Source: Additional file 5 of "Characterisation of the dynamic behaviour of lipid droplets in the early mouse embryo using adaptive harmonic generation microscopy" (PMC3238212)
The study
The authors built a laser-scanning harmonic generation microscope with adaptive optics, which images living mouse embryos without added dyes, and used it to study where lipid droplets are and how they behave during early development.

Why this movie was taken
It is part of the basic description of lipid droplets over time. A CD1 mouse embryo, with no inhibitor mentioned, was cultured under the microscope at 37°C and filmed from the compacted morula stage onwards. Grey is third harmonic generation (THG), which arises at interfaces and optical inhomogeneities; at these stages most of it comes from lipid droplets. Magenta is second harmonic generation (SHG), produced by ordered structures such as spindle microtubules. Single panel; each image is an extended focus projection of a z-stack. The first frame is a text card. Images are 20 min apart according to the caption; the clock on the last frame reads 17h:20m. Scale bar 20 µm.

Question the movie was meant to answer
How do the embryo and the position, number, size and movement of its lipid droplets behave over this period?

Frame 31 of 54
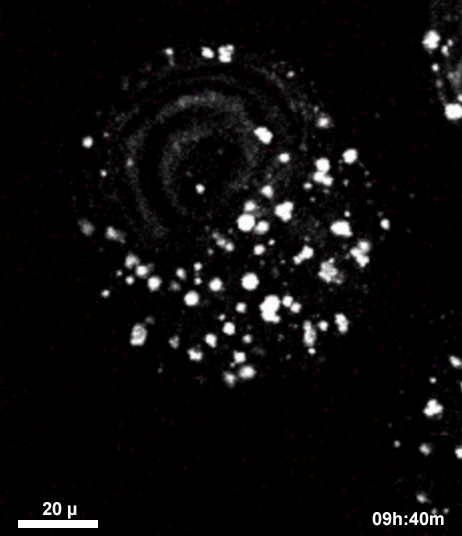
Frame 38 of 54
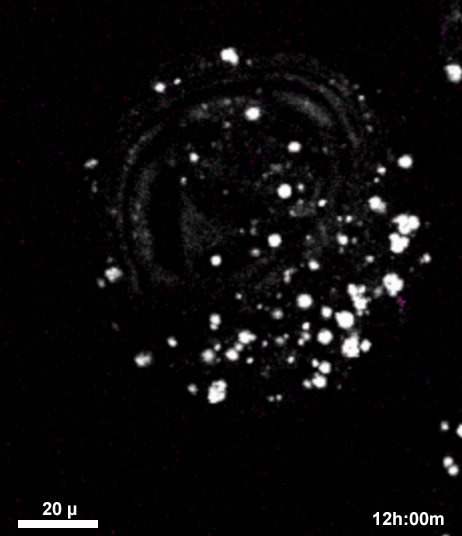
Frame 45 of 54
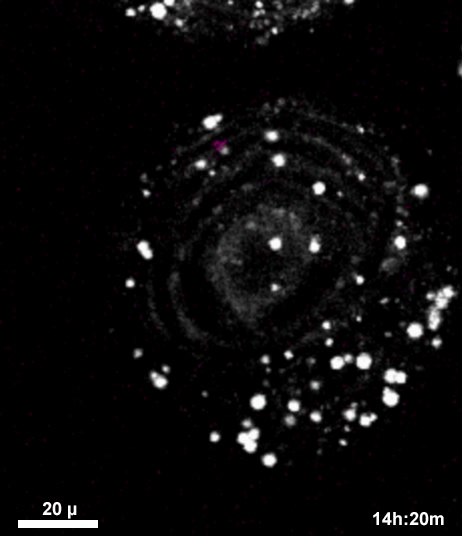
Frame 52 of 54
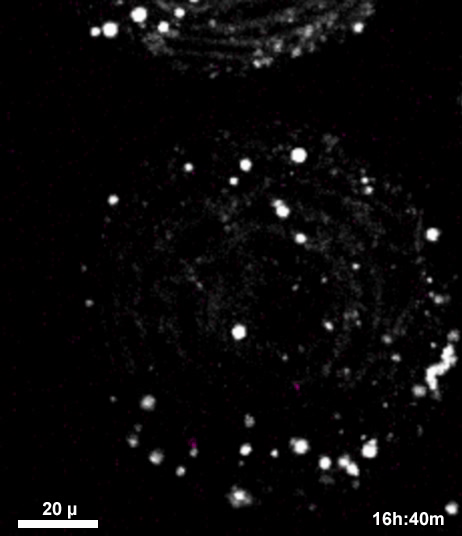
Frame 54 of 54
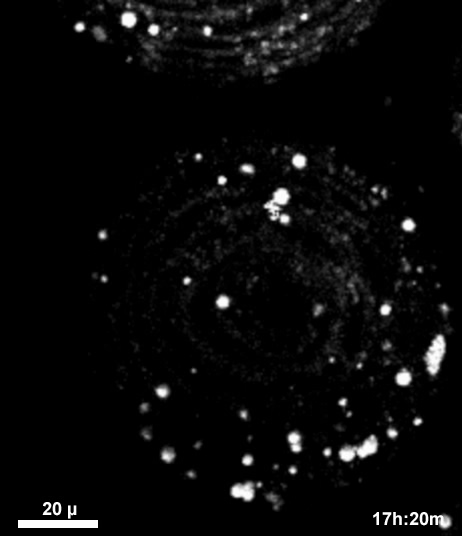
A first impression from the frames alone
Two droplets approach, stay docked as a dumbbell, become unequal, and a larger round body appears at the site. The stretched wall is sparse enough to follow a candidate pair. Two round droplets lie a few micrometres apart at 13h40-14h20, touch as a dumbbell by 14h40, and still look double at 15h00, 15h40 and 16h00. By 16h40 one partner is clearly smaller or dimmer. At 17h20 one larger round body lies at about this site. The notes say no merger was followed. Docking for an hour or more, then asymmetric shrinkage, fits slow lipid transfer between droplets (CIDE-type permeation in other cells) better than rapid coalescence. Identity across 20 min gaps is inferred, and rotation or a depth shift of one partner could mimic the shrinkage.

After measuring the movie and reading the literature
Two fat droplets dock, then perhaps merge
In one mouse blastocyst, one pair of fat droplets stays stuck together for over two hours and is replaced in the very last image by one round droplet of about their summed size, but there is no sign that one slowly drained into the other, and one last image cannot prove that they merged.

What cannot be tested comes first. Proof that two droplets merged needs later images, a side view and raw-stack volumes. This movie offers none: the merged-looking body is in the last frame only.

One pair in one blastocyst was followed. The two droplets are about 6 µm apart at 14h00-14h20 and touch at 14h40. They are a dumbbell in 7 of 7 independent views to 17h00, 140 min, centres 2.1-2.6 µm apart. The 15h20 image is a copy of 15h00. At 17h20 one round body lies there.

The reported slow shrinkage of one partner fails. The larger member swaps repeatedly, and the partner that looks small at 16h40 is bigger at 17h00, a frame the first reader lacked. There is no significant trend in seven points (p = 0.25). Four undocked neighbours fluctuate 1.4- to 4.7-fold in apparent volume, as expected from a projection with 1-3 µm steps and axially stretched droplets. The summed pair volume dips and recovers, which transfer between partners cannot cause.

The final body fits one disc as known singles do. Its radius, 8.1 px, matches the 8.3 px expected from merging the 17h00 partners, and only 2 of 154 singles are that large. Against this, the prediction over all seven docked frames is 7.8 +/- 0.7 px; masking the adjoining patch differently gives 7.9-8.45 px; and 4 of 64 matched singles turn double in the next frame, while 2 of 16 matched doublets turn single. Size change from the larger partner alone is within neighbour noise. True merger is therefore put at 35-40%; an end-on or partly missing partner is about as likely.

A ragged SHG/THG-bright patch appears at the contact at 17h00. It may be debris or light damage; a causal role is untested. SHG handling changes in the last two frames, so loss of its magenta means nothing.

The source text says aggregates did not fuse; Figure 4A prints this final image without comment. The nearest paper opened, PMC9256688, reports droplet fusion at this stage and hours-long docking with slow fusion in embryonic stem cells, tied to CIDEA. A CIDE-like rate of 4.8 µm^3/h would be lost in this noise, so slow transfer is neither shown nor excluded. What remains new is at most one live pair that might have merged. The docking is seen; merger is inferred; mechanism is untested.

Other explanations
1. Pair turned end-on, overlapping, or one partner outside the stack (40%). FOR: projection; axial step 1-3 µm, as few as 7 levels in Table 1; strong axial stretching; pair angle drifting from 92 to 56 degrees; double/single switches occur elsewhere, 2 of 16 and 4 of 64. AGAINST: an end-on pair should look as wide as its larger member, 7.2-7.3 px, not about 8.1.
2. CIDE-type slow net transfer (10%). FOR: documented in stem cells; a net rate of 4.8 µm^3/h quoted for pre-adipocytes could hide in this noise. AGAINST: no significant trend in 7 points, larger member swaps, small partner regrows at 17h00.
3. Merger provoked by light damage or debris (a sub-case of merger, perhaps a quarter of it). FOR: patch at the contact one frame before; paper reports cumulative photodamage. AGAINST: n = 1, could be coincidence; other magenta objects pass at 14h40-15h00.
4. Misidentification (10%). FOR: 20 min gaps, one effectively 40 min because of the duplicate; 17 of 37 doublets are lost by automatic matching. AGAINST: the neighbour constellation can be followed by position.

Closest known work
Nearest: PMC9256688 (passages opened). Droplets cluster and fuse from morula to blastocyst; CIDEA promotes it; time-lapse in embryonic stem cells shows pairing, docking and slow fusion by lipid transfer over about 4 h. Same: docking for hours, then one round droplet, same developmental stage. Differs: its embryo evidence is stage comparison and its live sequence is in stem cells. Left as new: at most one live pair in one blastocyst that may have merged, in the very movie of a paper that denies fusion.
PMC3238212 (source, opened): same movie, reports no fusion.
PMC4920167 (passages opened): fewer, larger droplets by blastocyst, 'suggesting fusion'; no pair followed.
PMC9989828 (passages opened): small-to-large flux at Cidec interfaces, with rates.
PMC3009727 (passages opened): strict fusion criteria; apposed droplets can mimic fusion in projections; fused volume conserved.
PMC3237475 (opened, only a methods passage returned; abstract): FSP27 clustering then fusion. PMC4755750 (abstract only), PMC4208781 (abstract only).

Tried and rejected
Two-Gaussian clipped fits gave way to saturated discs because cores are clipped. The inequality trend was rejected (p = 0.25). Choosing frame 53 alone for the size prediction is favourable; over seven frames it is 7.80 +/- 0.66 px. The section movie could not give depth: crops at the pair are dark from 14h40 on. Embryo segmentation for wall tilt failed. An earlier apparent doublet at 13h00 followed by a round body at 13h20 was not counted, identity unsafe. Automatic doublet tracking lost 17 of 37 and left 3 ambiguous, so it is a weak control; its two double-to-single cases were not verified by eye. Inhibitor movies gave no trackable pair.

